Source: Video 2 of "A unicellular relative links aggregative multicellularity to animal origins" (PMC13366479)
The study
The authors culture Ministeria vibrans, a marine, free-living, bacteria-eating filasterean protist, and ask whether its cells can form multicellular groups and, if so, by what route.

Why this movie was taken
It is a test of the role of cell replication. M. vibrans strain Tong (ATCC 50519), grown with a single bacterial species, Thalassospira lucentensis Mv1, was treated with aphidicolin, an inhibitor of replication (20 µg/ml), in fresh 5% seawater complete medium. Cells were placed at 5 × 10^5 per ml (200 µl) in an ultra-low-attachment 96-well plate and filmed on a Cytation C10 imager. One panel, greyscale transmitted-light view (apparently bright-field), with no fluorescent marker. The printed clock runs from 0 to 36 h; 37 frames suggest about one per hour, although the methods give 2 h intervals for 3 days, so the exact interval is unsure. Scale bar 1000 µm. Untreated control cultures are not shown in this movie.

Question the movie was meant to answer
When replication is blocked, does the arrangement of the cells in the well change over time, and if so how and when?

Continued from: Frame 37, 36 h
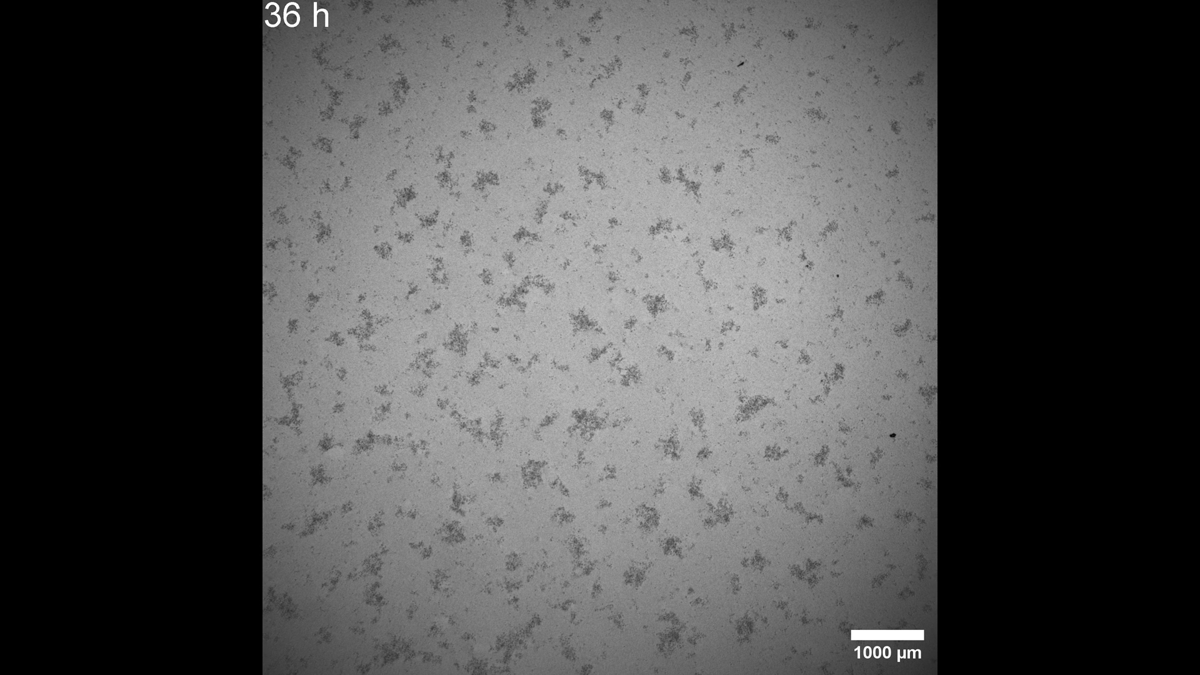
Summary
*Ministeria vibrans* cells form groups here by meeting and adhering, first as small clumps and then as clumps that join. At 0 h the population is dispersed as faint specks, probably single cells and doublets. Until about 9 h cells mainly settle, covering up to a fifth of the floor, and their loose chains and patches reshuffle from hour to hour. Between 7 and 11 h the clumps become fixed in place, and until 19 h they only draw in slowly, a strand splitting into two shortening pieces. Between 19 and 20 h the whole pattern comes loose, and separate objects drop by about 40%. Whole clumps then pool and tighten until about 31 h. From 31 to 36 h pooling nearly stalls: some aggregates compact while others loosen. Covered area falls by about a third between 20 and 36 h. Microvilli may make and shorten the contacts, but they are not resolved. Merging stays local, without a common centre. The printed bar is probably several- to tenfold too long, since it makes the field wider than the well; proportions are safer than absolute sizes.

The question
Yes: under aphidicolin, the cells go from dispersed (0 h) to many small, loose, shifting groups (5 h), clumps fixed in place (11–19 h), then, after an abrupt release at 19–20 h, fewer, larger aggregates with wide clear gaps (26 and 36 h). Joining of clumps without net growth in covered area after 13 h supports aggregation of existing cells and argues that continued replication is not needed, as found in *Capsaspora* under aphidicolin (PMC3870316). An untreated culture in another movie of the paper passes through the same stages on nearly the same clock, but diverges after about 22 h: by 36 h its aggregates are rounder and denser and cover about 1.8 times as much floor, and they keep growing to 72 h. Division therefore seems unnecessary for starting groups but probably helps enlarge them. This depends on aphidicolin having worked and on the wells being comparable; cells are not counted, the drug could weaken cells in other ways, and bacteria may form part of the clumps.

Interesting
1. The switch at 19–20 h also occurs in the untreated culture at 20–21 h, where one region changes before the rest. It could be release of clumps from a bacterial film or the floor: in both cultures the floor between clumps dims until about 20 h and then brightens, which bacterial growth and later removal could explain, as could exposure changes. Confidence is high that the change is real and does not need the drug, low on its cause. Test: replicate wells on separate plates, faster z-stack imaging, labelled bacteria, and bacterial density varied.

2. Some treated aggregates compact and later loosen, and total clump signal falls after 20 h while it rises in the untreated culture. Without new cells, aggregates may not be able to stay compact, or the drug may harm cells. Confidence is moderate for the difference, low for the cause. Test: cell counts and viability under aphidicolin, washout, mixing two labelled populations to track exchange, and perturbing actin.

3. Many local aggregates form without a common centre, and growth nearly stops while clumps are immobile, suggesting that short-range encounters, not a well-wide attractant, set their spacing. Confidence is moderate; local attraction remains possible. Test: vary cell density, track cells for directed movement, and compare gently mixed with still wells, including bacteria-only controls.

